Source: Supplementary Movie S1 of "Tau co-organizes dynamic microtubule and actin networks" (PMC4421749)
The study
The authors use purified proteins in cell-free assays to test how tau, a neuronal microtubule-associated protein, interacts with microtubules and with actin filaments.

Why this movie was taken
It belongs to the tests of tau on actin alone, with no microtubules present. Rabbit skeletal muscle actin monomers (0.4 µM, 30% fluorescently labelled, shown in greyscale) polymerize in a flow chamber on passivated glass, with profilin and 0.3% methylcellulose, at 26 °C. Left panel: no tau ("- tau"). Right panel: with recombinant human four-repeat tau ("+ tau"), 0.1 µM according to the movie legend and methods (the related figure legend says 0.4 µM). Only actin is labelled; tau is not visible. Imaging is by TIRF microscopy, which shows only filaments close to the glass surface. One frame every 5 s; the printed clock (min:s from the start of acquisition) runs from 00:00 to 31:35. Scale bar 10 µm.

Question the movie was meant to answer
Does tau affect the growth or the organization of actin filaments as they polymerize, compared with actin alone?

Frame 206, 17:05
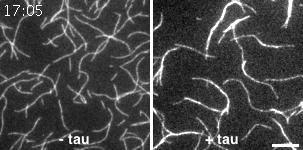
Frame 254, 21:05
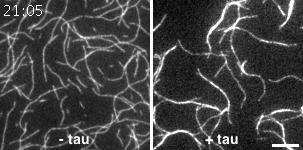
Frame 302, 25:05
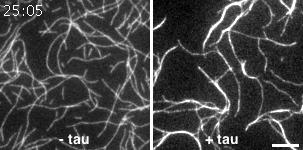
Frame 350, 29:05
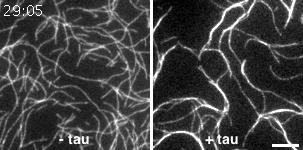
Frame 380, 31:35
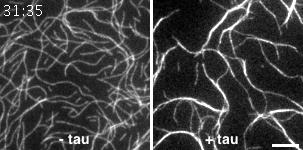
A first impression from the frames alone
A crossing filament slides lengthwise through its contact, then the crossing turns into a growing zippered overlap. Seen: at 25:05-25:15 a side filament about 12 µm long hangs from the strand. At 26:10 and 27:00 it crosses as an X, with one end now above the strand and total length only slightly changed. By 27:55-28:50 the two share a segment with splayed tips at both sides. By 29:45-31:35 the shared, brighter segment is roughly 7 µm by eye. Inference: the first contact allowed axial sliding, and the large-angle crossing then became side-by-side binding. This is one of the clearest single-pair zippering events in the sampled frames, so zipper speed and possibly adhesion strength could be measured here. Alternative: the upper part at 26:10 is a different filament that joined, since another filament hangs nearby at 25:05.

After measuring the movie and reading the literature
One actin filament joins a tau-made bundle
With tau present, one growing actin filament moved back and forth across a two-filament strand, came off almost completely, and then lay side by side with it along about 4 to 6 µm until the end; the back-and-forth movement also happens without tau, so only the lasting side-by-side stage fits the bundling that the paper already reports.

Actin filaments with tau gather into bundles, and this event shows one filament joining. The most important test went against the striking half of the claim: lengthwise sliding through a crossing also occurs without tau. In the control panel I traced two crossing filaments, and both shifted through their contacts by about 3 and 9 µm, one with a partial return (2 of 2). The crossings stayed together for minutes, and the crossed filament bent at them. Sliding and kinks therefore do not show a special tau contact.

What the reader saw is otherwise largely there. The side filament appears below the strand at frames 293-297, hangs from one spot for about 45 s, and then pokes through to the other side. It is one filament by brightness and grows at about 1.4 µm/min, in the range of the paper. What appears above the strand disappears below it, and the motion reverses. The idea that two different filaments were confused can be dropped.

The later story needs correcting. The strand already carried two filaments from at least frame 250, so brightness rises 1.3-fold, not twofold. At frames 339-340 the newcomer is off the strand over most of its length, with at most a point contact. It returns nearly parallel; an overlap of 3.5 µm forms within about 40 s and then hardly grows (0.24 ± 0.11 µm/min). Its final length is 4.6 or 6.5 µm depending on threshold, with a fourth filament confusing the end. It is a poor event for measuring zipper speed or adhesion.

The part that may depend on tau is that the overlap lasts. Bright overlaps remain after 2 min in 0.52-0.93 of cases with tau and 0.21-0.41 without, including control windows of similar filament density (0.21-0.34). Those windows are earlier in the movie, the measure follows places rather than pairs, and there is one chamber per condition. Tau itself is not seen, so its role in this event is inferred.

The paper reports this bundling and shows static bundles in Fig. S1f; it traces no filament pair. Zippering is known for fascin and cross-linker-driven sliding for anillin. Movies S2 and S3 could not test the event at the frames sampled. What is left as new is one well-resolved example, n = 1, of ordinary tau bundling.

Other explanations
1. Unbound or non-specific crossing while sliding. For: 2 of 2 control crossings slide by 3-9 µm and bend the crossed filament; near-detachment at 339-340. Against: hinge fixed at x 258 ± 1 for about 45 s (frames 297-306) and strand kinks at 306-311, but kinks occur in control too. About 0.75; it is now part of the best explanation.

2. Upper and lower parts are different filaments (reader's alternative). Against: unbroken trace, compensating lengths, neighbour from above stays separate at frames 303-340. About 0.05.

3. A hidden upper end peels off or drops into the TIRF field. For: A itself came into view over about 20 s. Against: the lower part shortens as the upper grows, and this reverses. About 0.1.

4. Methylcellulose depletion alone makes the overlap last. For: it is present. Against: control has the same methylcellulose and 120 s survival of only 0.21-0.41. About 0.1.

5. Brightening is only filament D. Against: the rise is at frames 344-350, before D reaches x 260 (about 360). About 0.1 for the rise; D may explain the later lengthening.

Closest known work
PMC4421749 (source, opened): tau bundles actin in this very movie. Same: lasting side-by-side association. Left over: the history of one filament, n = 1.

PMC9479110 (opened, passages; nearest for zippering): fascin bundling by TIRF, says filaments 'zipper' together as binding propagates (citing Breitsprecher 2011, not opened). Differs: fascin instead of tau.

PMC8319318 (opened, passages; nearest for sliding): anillin, a non-motor cross-linker, slides partly overlapping filaments to increase overlap to a plateau, also in 0.1% methylcellulose. Differs: directed sliding in a parallel overlap, never decreasing; here sliding is both ways and also occurs without the cross-linker.

PMC5719408 (opened, passages): tau binds F-actin by dynamic multivalent contacts, at least two helices needed for bundling. Gives a mechanism; no filament-pair movie in the passages read.

PMC2784441 (abstract opening only): proline-rich domain of tau and actin.

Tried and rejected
Wrong 'hub' (lower right star) set aside. Rejected: identity swap; A being bundled filament B peeling off (intensity right of x 275 stays 1.8-1.9 x single); drift, repeats, clipping. Rejected after control tracing: sliding and kinks as signs of a tau contact. Zipper speed and adhesion strength: not measurable here (three or more filaments, threshold-dependent length). Control survival test repeated without thick bundles and at matched density, same outcome. Not done: a blind count of all crossings matched for angle in both panels; two-colour actin.

